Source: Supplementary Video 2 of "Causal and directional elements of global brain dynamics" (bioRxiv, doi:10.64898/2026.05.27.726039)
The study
The authors image spontaneous activity across the whole dorsal cortex of awake, head-fixed mice through the intact, cleared skull. They use a computational method (convolutional non-negative matrix factorization) to extract recurring patterns in space and time, called elements.

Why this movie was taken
It displays the elements computed separately for four groups of mice expressing a GCaMP calcium sensor in different neurons. These are computed consensus patterns, not raw recordings. Rows: Cux2 (superficial excitatory), CaMKIIα (excitatory, layers 2/3 and 5), VIP interneurons, Sst interneurons. Columns are the authors' element labels: AL, anterolateral; AS, active sensing; MS, medial somatomotor; V, visual; MA, medial associative; OB, olfactory. Each panel is a dorsal cortex map aligned to the Allen atlas. Brightness presumably shows normalized activity (0–1); no colour bar is visible. Data rate 31.25 frames per second (32 ms per frame), played at quarter speed (7.8 fps). Elements were computed as 15 frames (480 ms); the file may repeat frames. No clock or scale bar.

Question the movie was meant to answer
Where and when does activity appear in each element, and how do the patterns compare between cell types?

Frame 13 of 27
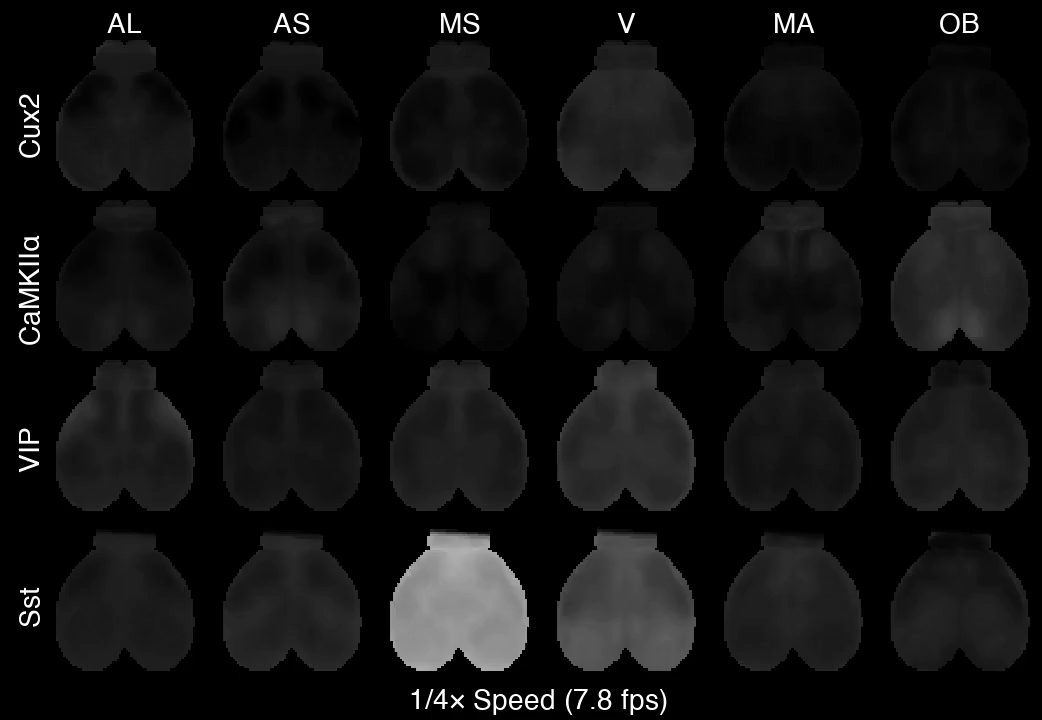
The dorsal cortex of an awake mouse is a sheet of linked sensory, motor and association areas whose activity keeps shifting even without a task. Excitatory neurons, superficial in the Cux2 mice and in layers 2/3 and 5 in the CaMKIIα mice, carry signals between areas and across the callosum. In other work, Sst interneurons inhibit excitatory dendrites, while VIP interneurons often inhibit Sst cells and so release local circuits. GCaMP reports spiking-related calcium, pooled from many cell bodies and processes, and lags and outlasts the spikes. Each map is a computed recurring motif, so the movie asks whether these classes share routes and timing across cortex.

At this moment most populations are near their low level. Sst cells in MS are the exception, active across nearly the whole cortex rather than only in medial somatomotor areas; a brain-wide state change such as arousal could do this, but that is a guess. Sst activity in V is weaker and favours posterior, visual cortex. CaMKIIα neurons in OB are modestly active, most strongly near the posterior midline, probably retrosplenial cortex, and VIP cells in AL favour the anterolateral margins. Both hemispheres match closely, consistent with callosal or shared subcortical drive. One frame cannot separate rise from decay, and normalization limits comparing strength between cell types.

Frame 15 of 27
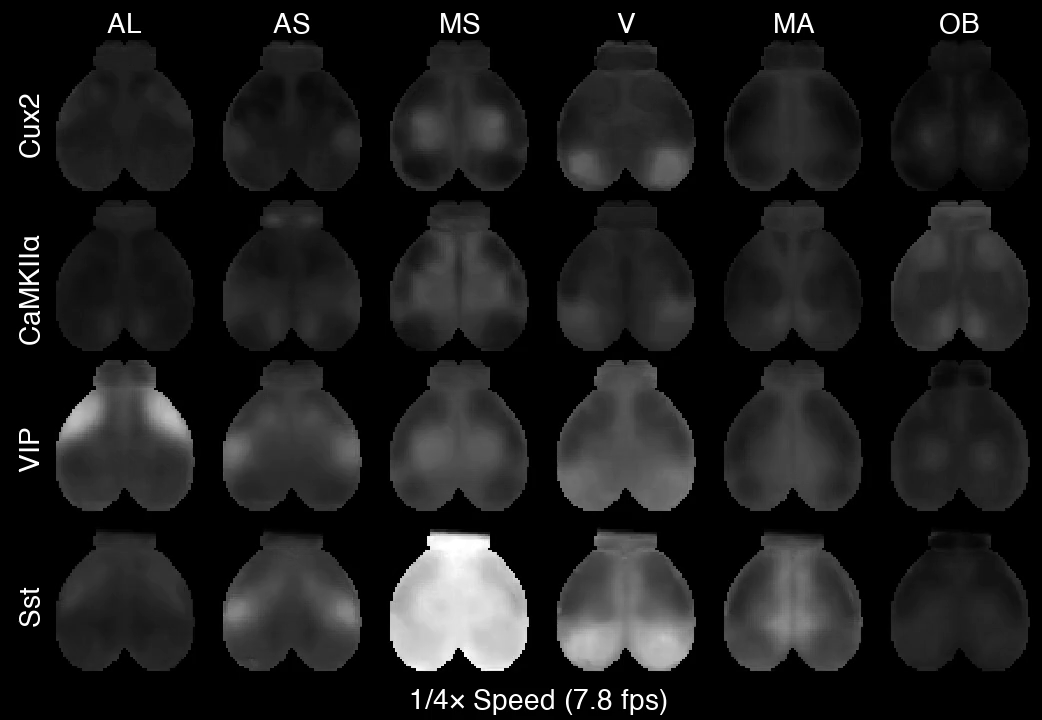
Local circuits are now being recruited area by area, and most patches intensify in place rather than travelling across cortex. Rapid bilateral input from thalamus or other cortex, amplified by recurrent excitation, probably drives this. Sst activity in MS was therefore rising at the last note and now nears maximum, still cortex-wide.

In V, Cux2 neurons form compact patches in visual cortex, whereas Sst activity covers most of posterior cortex and runs along the midline; VIP activity also rises posteriorly, but more diffusely. In MS, Cux2 and VIP cells favour paired patches, probably limb somatosensory cortex, while CaMKIIα activity extends into medial frontal motor areas. VIP cells in AL surge anterolaterally, probably in orofacial cortex. Both interneuron classes rise laterally in AS, perhaps around whisker cortex.

Shared territories fit excitation recruiting inhibition locally, as known from other work, with Sst cells pooling broader input. But these are different mice, so timing between rows cannot show which class drives which.

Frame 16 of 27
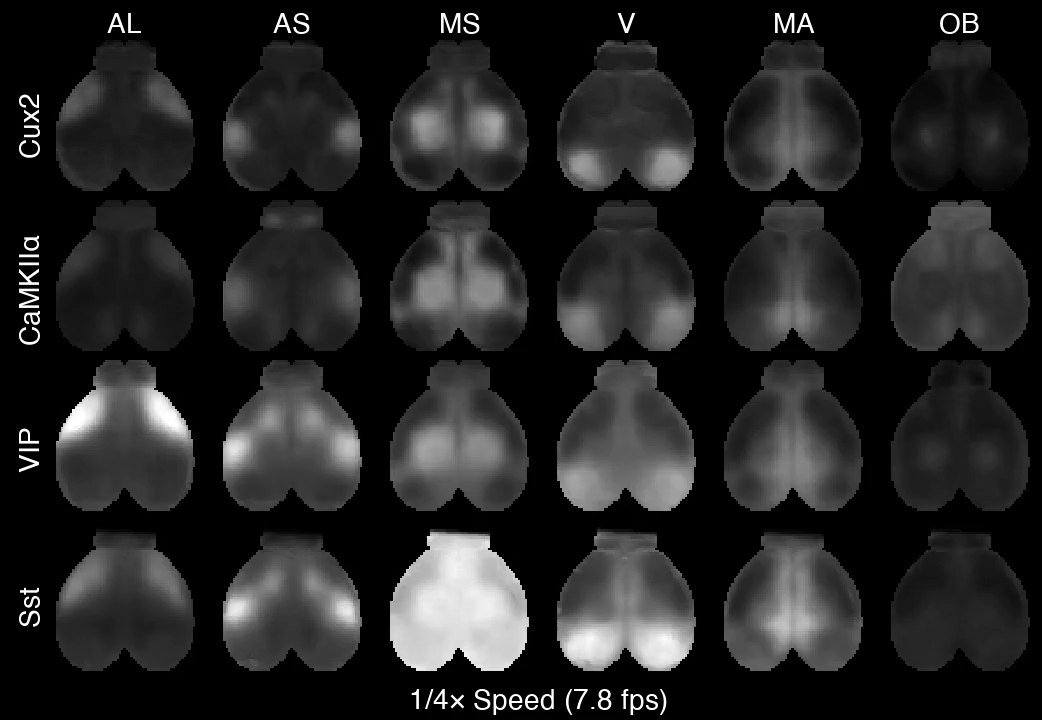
Sensory and frontal areas are now active together. In AS, VIP and Sst cells intensify at the lateral patches while a second bilateral pair, barely detectable in the last note, strengthens in frontal cortex near the midline. Cux2 neurons do this more faintly; CaMKIIα neurons rise mainly laterally. In every class the frontal cortex lags, at about two-thirds of the lateral level in the interneurons and under half in the excitatory classes. Whisker motor cortex receives dense input from whisker sensory cortex in other work (PMC5196025), so this probably shows that pathway engaging. VIP and Sst activity also fills the cortex between the two sites almost as strongly as the frontal pair, so these classes do not simply skip from one area to the other. Shared input of unequal strength could also explain the lateral lead.

In MS, CaMKIIα neurons surge in the same presumed limb somatosensory patches as Cux2 and VIP cells, while keeping their medial frontal strip. Sst activity there has plateaued. Visual patches sharpen in every class, including VIP, and MA activity climbs along the midline, for CaMKIIα most strongly in probable retrosplenial cortex. In AL, Cux2 and Sst cells begin rising where VIP cells are near maximum, but element alignment could create that offset.

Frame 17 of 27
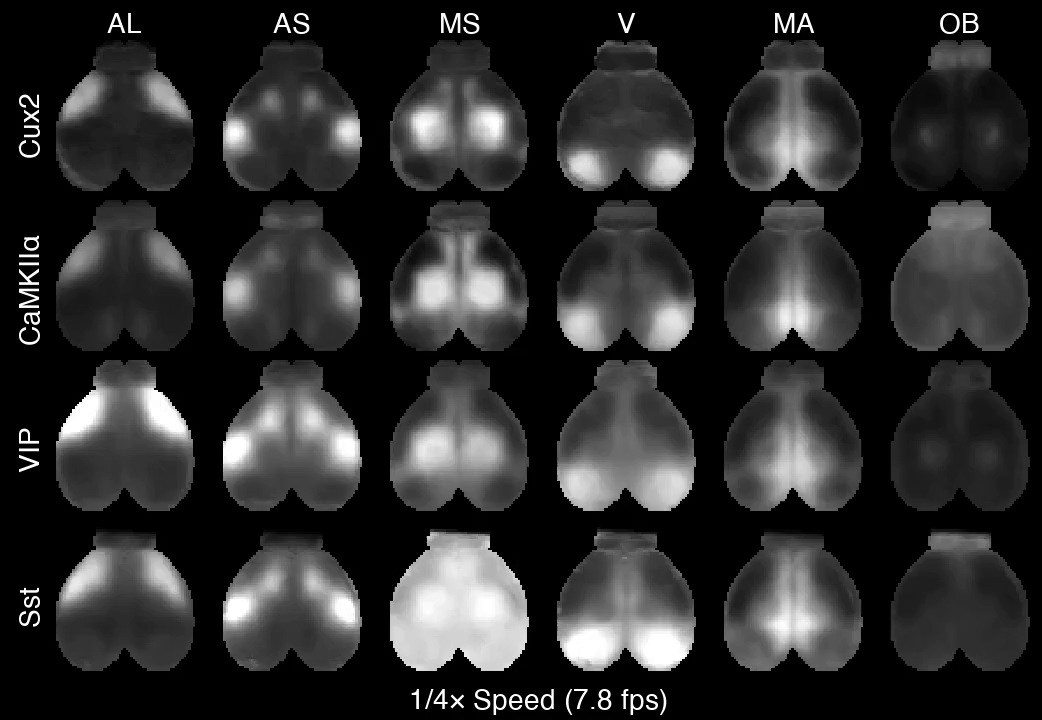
Excitatory and interneuron populations now climb together in most areas, as local recurrent excitation probably amplifies input that has already arrived. Cux2 and CaMKIIα neurons rise steeply in visual cortex (V) and the presumed limb patches (MS), keeping pace with VIP cells there, and activity stays largely within those territories, as expected if inhibition and area-specific wiring contain it. Only in AL and AS do they start clearly behind an interneuron class. Cux2 neurons now show the frontal pair in AS clearly and CaMKIIα neurons faintly, so all four classes share this probable whisker sensory-motor pairing. In AL, Cux2, CaMKIIα and Sst cells rise in the territory VIP cells already occupy.

Sst activity in MS dims slightly along the cortical midline and more in the olfactory bulb, holds or rises elsewhere, and strengthens in the paired somatomotor patches, which now stand out. This refines the earlier cortex-wide reading: a broad signal, perhaps arousal-related, seems to overlie a local one.

In OB, the olfactory bulb brightens in Cux2, CaMKIIα and Sst mice and just begins to in VIP mice. The posterior-midline bias of CaMKIIα activity is lost because the rest of the cortex rises around it. Odour sampling by sniffing could drive the bulb, but breathing is not shown.

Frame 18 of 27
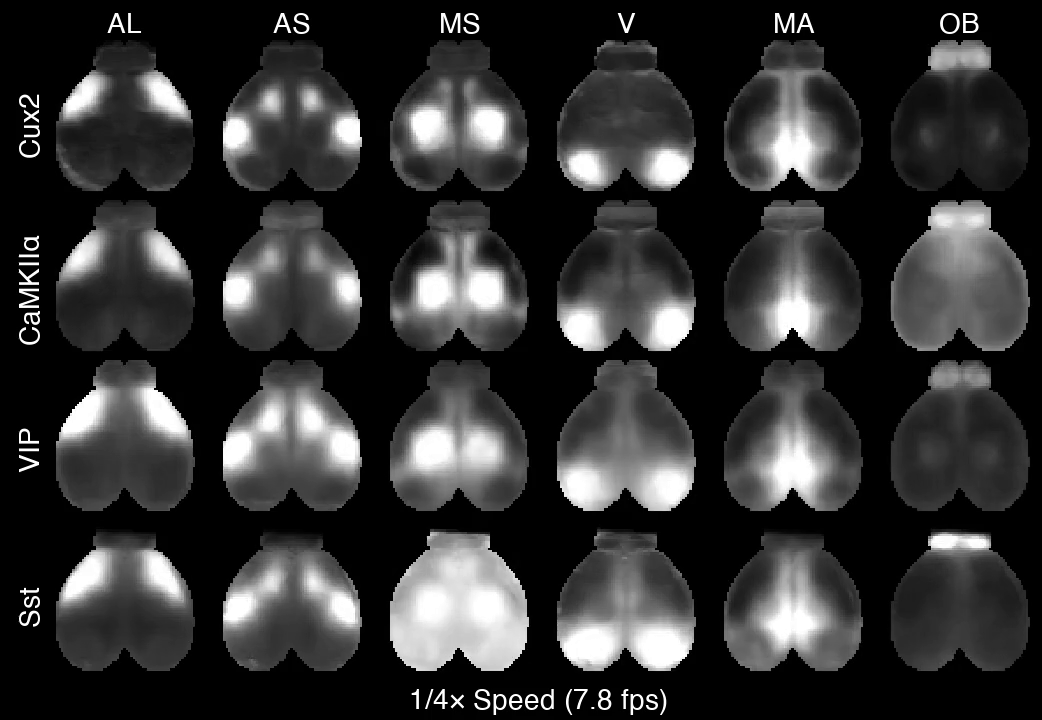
The olfactory bulb now activates abruptly, mostly without the neocortex. In OB, Sst cells jump from under half to near maximum in one step, CaMKIIα and Cux2 neurons climb, and VIP cells, only faintly active there in the last note, join. Cortex stays weakly active in the Cux2, VIP and Sst mice, which fits the bulb receiving nasal input directly, without a thalamic relay; a sniff is a plausible trigger. CaMKIIα mice differ, with activity rising across cortex, most at the frontal midline. In other work, bulbar CaMKIIα is found in granule cells, which are inhibitory, and not in mitral cells (PMC3387027), so this bulb signal may be largely inhibitory.

In MA, activity in every class swells along the posterior midline, probably retrosplenial cortex. CaMKIIα neurons stay compact there, while Cux2, VIP and Sst activity spreads into neighbouring medial parietal cortex.

Cux2, CaMKIIα and Sst cells reach or approach maximum in AL, narrowing VIP's lead. CaMKIIα neurons now show the frontal AS pair clearly. The broad Sst activity in MS keeps dimming only along the midline and in the bulb, while it holds or rises slightly elsewhere.

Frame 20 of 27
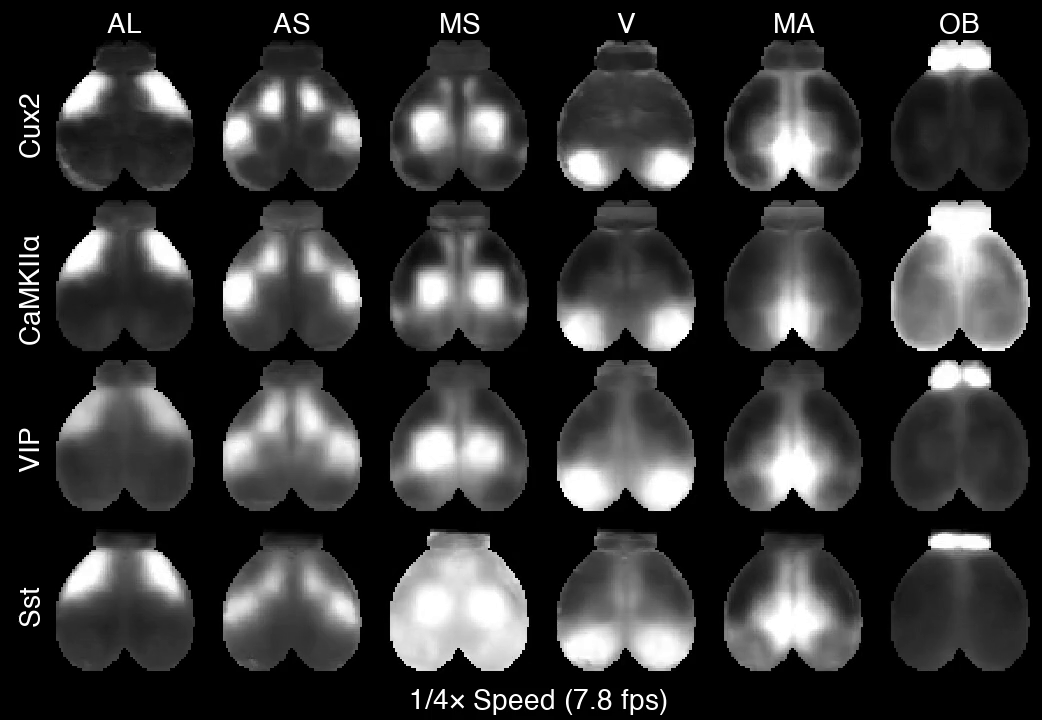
Activity in AS now shifts from sensory toward frontal cortex. In Cux2 mice the lateral patches dim slightly while the frontal pair strengthens and comes to match them; CaMKIIα neurons also gain frontally while their lateral patches hold. That order supports a sequence from whisker sensory to motor cortex over shared input of unequal strength alone, though slower frontal responses remain possible. VIP and Sst cells begin to fade at both sites by similar amounts. Because GCaMP outlasts spiking, their firing probably dropped earlier.

AL shows a similar shift on a smaller scale: in Cux2 and CaMKIIα mice the posterolateral part levels off while the anteromedial part, nearer frontal motor cortex, keeps gaining. VIP activity in AL falls as CaMKIIα activity peaks, so VIP's earlier lead becomes an earlier exit, which a real lead or shifted element alignment would both produce. In MS, CaMKIIα activity wanes first in its medial frontal strip and Cux2 activity begins to wane, while VIP activity stays high.

In OB, the bulb is near maximum in every class. Only CaMKIIα activity also climbs in cortex, strongest along the frontal midline and the cortical margins; widespread excitation could explain this, but residual blood-flow or motion signal could contribute.

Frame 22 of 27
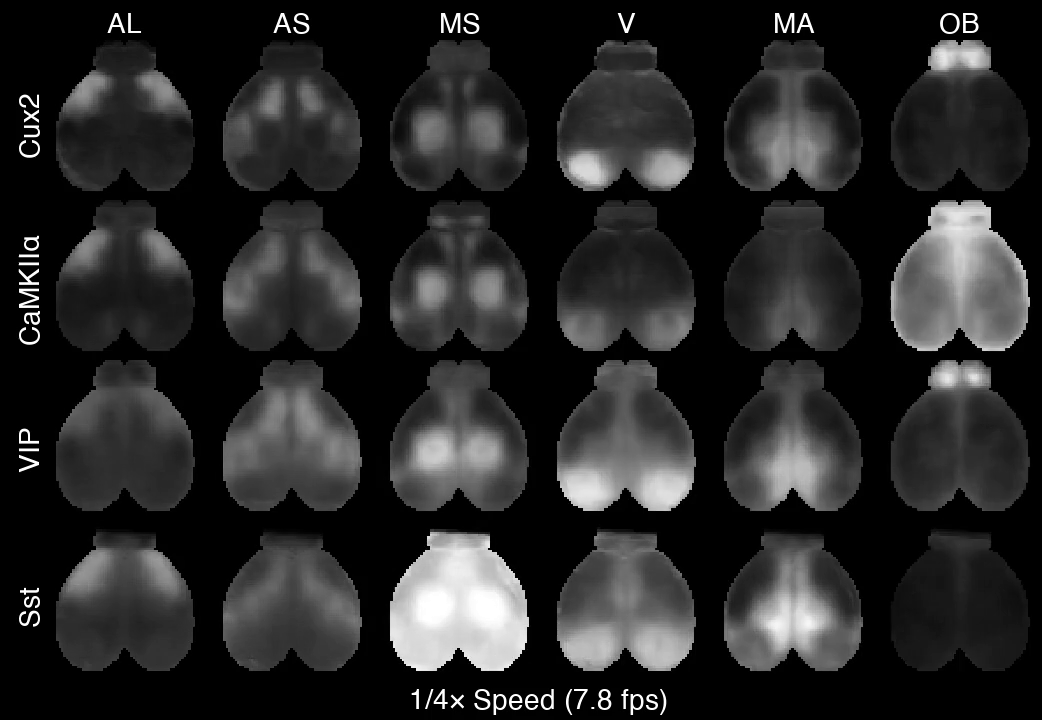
Most cortical populations are now shutting down, as calcium is cleared and GCaMP unbinds it after firing has dropped; synaptic inhibition and adaptation probably ended that firing. The fade runs in the order of the rise. In AS, Cux2 neurons drop to about a quarter of their peak laterally while the frontal pair outlasts them. In CaMKIIα mice the two sites fade to similar levels, although frontal activity was under half of lateral during the rise, so the frontal response came later there too; VIP and Sst cells show the same asymmetry. In AL, every class now favours the anteromedial side of a territory that filled from its posterolateral side.

Decay differs by class and area. In V, CaMKIIα activity collapses, Sst and Cux2 activity falls less, and VIP activity stays strongest. In MA, CaMKIIα activity drops to about a third while Sst cells hold longest. Local circuit differences could cause this, as could sensor kinetics or element alignment.

Sst activity in MS recovers slightly along the cortical midline and in the olfactory bulb, so the earlier fade there was only a dip, perhaps in a fluctuating global state or residual motion or blood-flow signal. In OB, Sst bulb activity vanishes, whereas CaMKIIα cortical activity persists as its bulb dims, suggesting partly separate sources.

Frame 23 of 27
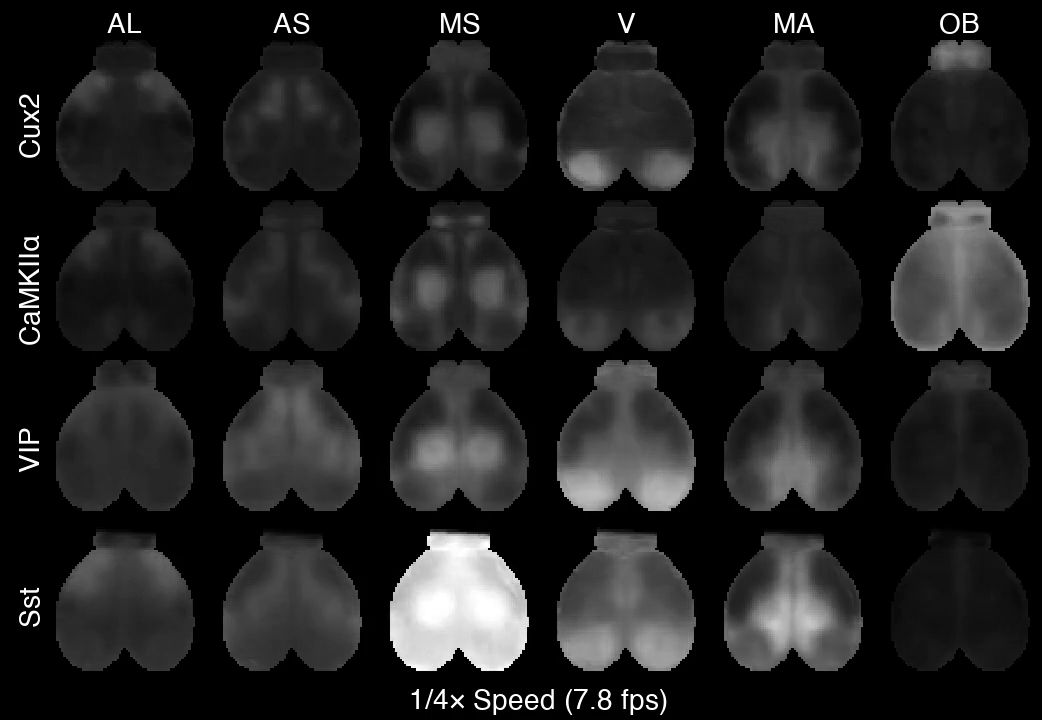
Populations are going quiet, and what remains lies on the late side of each territory rather than spreading into new areas. In AL, Cux2, CaMKIIα and Sst activity falls toward the level VIP cells reached earlier and survives best anteromedially. In AS, Cux2 neurons keep only a faint frontal pair, about twice as strong as their lateral trace, continuing their lateral-then-frontal order. CaMKIIα traces are similar at the two sites. In V, the remaining activity leans toward posteromedial visual cortex in every class. Firing that ends first where it began would produce this.

VIP cells in the olfactory bulb drop from about four-fifths of maximum to a fifth in one step. GCaMP6f decays more slowly than this in vitro, with a half-time of about 71 ms (PMC5138832), so the earlier explanation by calcium clearance is incomplete; signal processing or element boundaries probably sharpen the offset. CaMKIIα activity in OB instead dims across bulb and cortex together, leaving two bulb foci darker than their surroundings, perhaps a widespread component outlasting the bulb response.

Sst cells hold longest in MA and stay near maximum cortex-wide in MS, while VIP cells remain strongest in V.

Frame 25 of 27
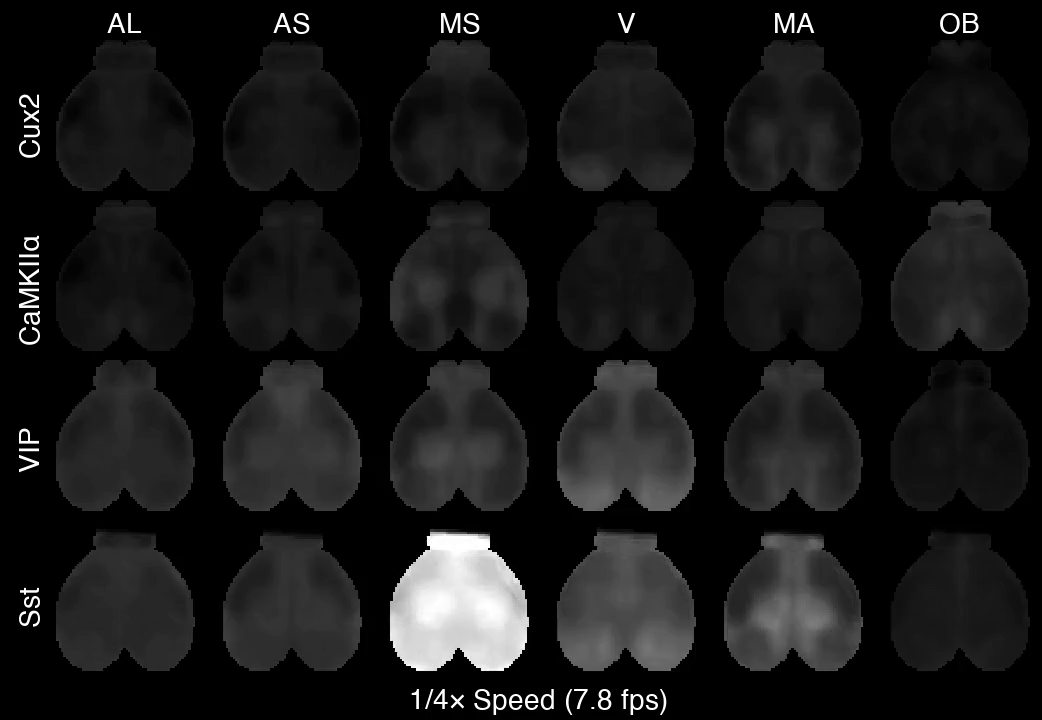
Excitatory populations are now almost silent across cortex, while the two interneuron classes keep more of their activity, mainly in MS, V and MA. The Cux2 and CaMKIIα limb patches in MS fade to traces, and Cux2 visual patches nearly vanish. VIP activity in V falls to about half its last level, and what remains of VIP and Sst activity there is broad rather than patchy. Lingering inhibition could help keep circuits quiet, but sensor and normalization differences could also produce this.

Switching off is uneven within MA. Cux2 activity drops along the posterior midline before the flanking medial parietal cortex, and CaMKIIα signal there sinks below its surroundings; earlier retrosplenial shutdown, or blood-flow signal near the midline vessels, could explain both. In OB, CaMKIIα activity collapses in bulb and cortex together, leaving a weak posterior-medial remnant.

Sst cells in MS alone stay near maximum, essentially unchanged across the cortex and with the olfactory bulb as bright as the limb patches. A signal this uniform could follow a global state such as arousal or movement, but a shared optical or blood-flow signal would look the same.

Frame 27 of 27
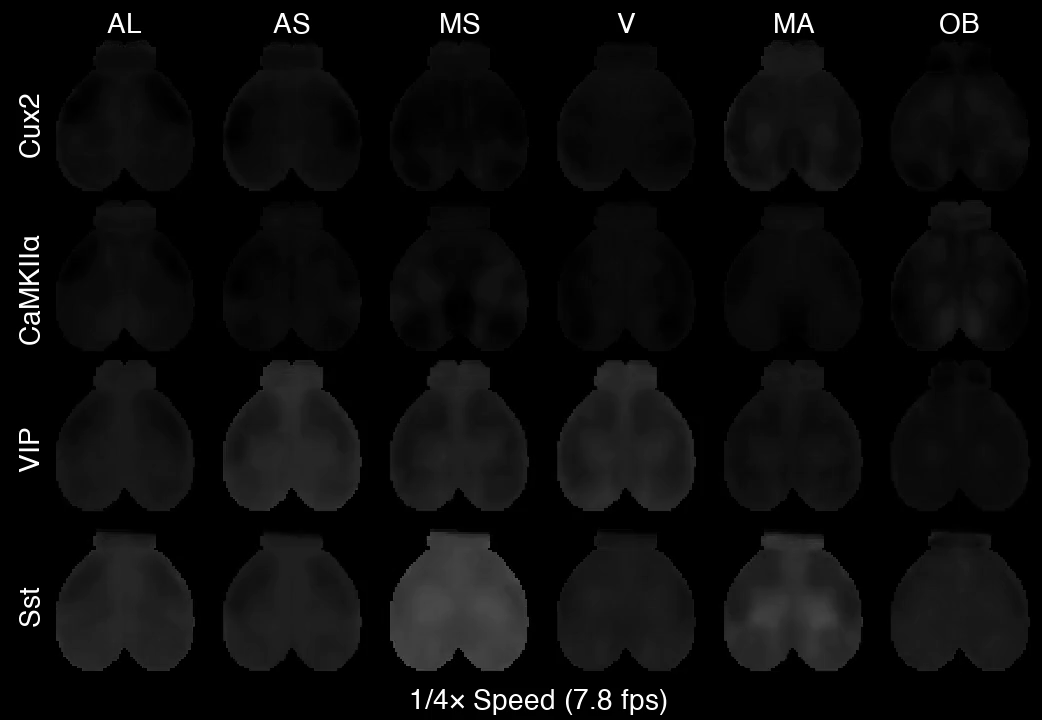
The cortex is now near quiet in every class, as the last broad interneuron signal ends. Sst activity in MS first dims slightly along the midline, then collapses from near maximum to a low level across the whole cortex in one step, leaving only faint patches. Sst cells could stop firing together, but calcium bound to GCaMP usually clears more slowly, and nearly every other panel also steps down at the same moment. The edge of the computed element therefore probably cuts this signal short, and its true duration cannot be read here.

VIP and Sst cells lose their remaining visual bias in V, and Cux2 visual patches vanish. Sst cells in MA keep the clearest pattern, in paired medial parietal patches, while VIP cells in AS and V retain a dim, diffuse signal.

Overall, the classes share cortical territories and, in AL, AS and V, the order in which those territories fill and empty. They differ in breadth and decay: interneuron activity is broader in V and somewhat in AL, and lasts longer in MS, V and MA, consistent with inhibition pooling wider input. MA breadth and the brief bulb response do not follow that rule.

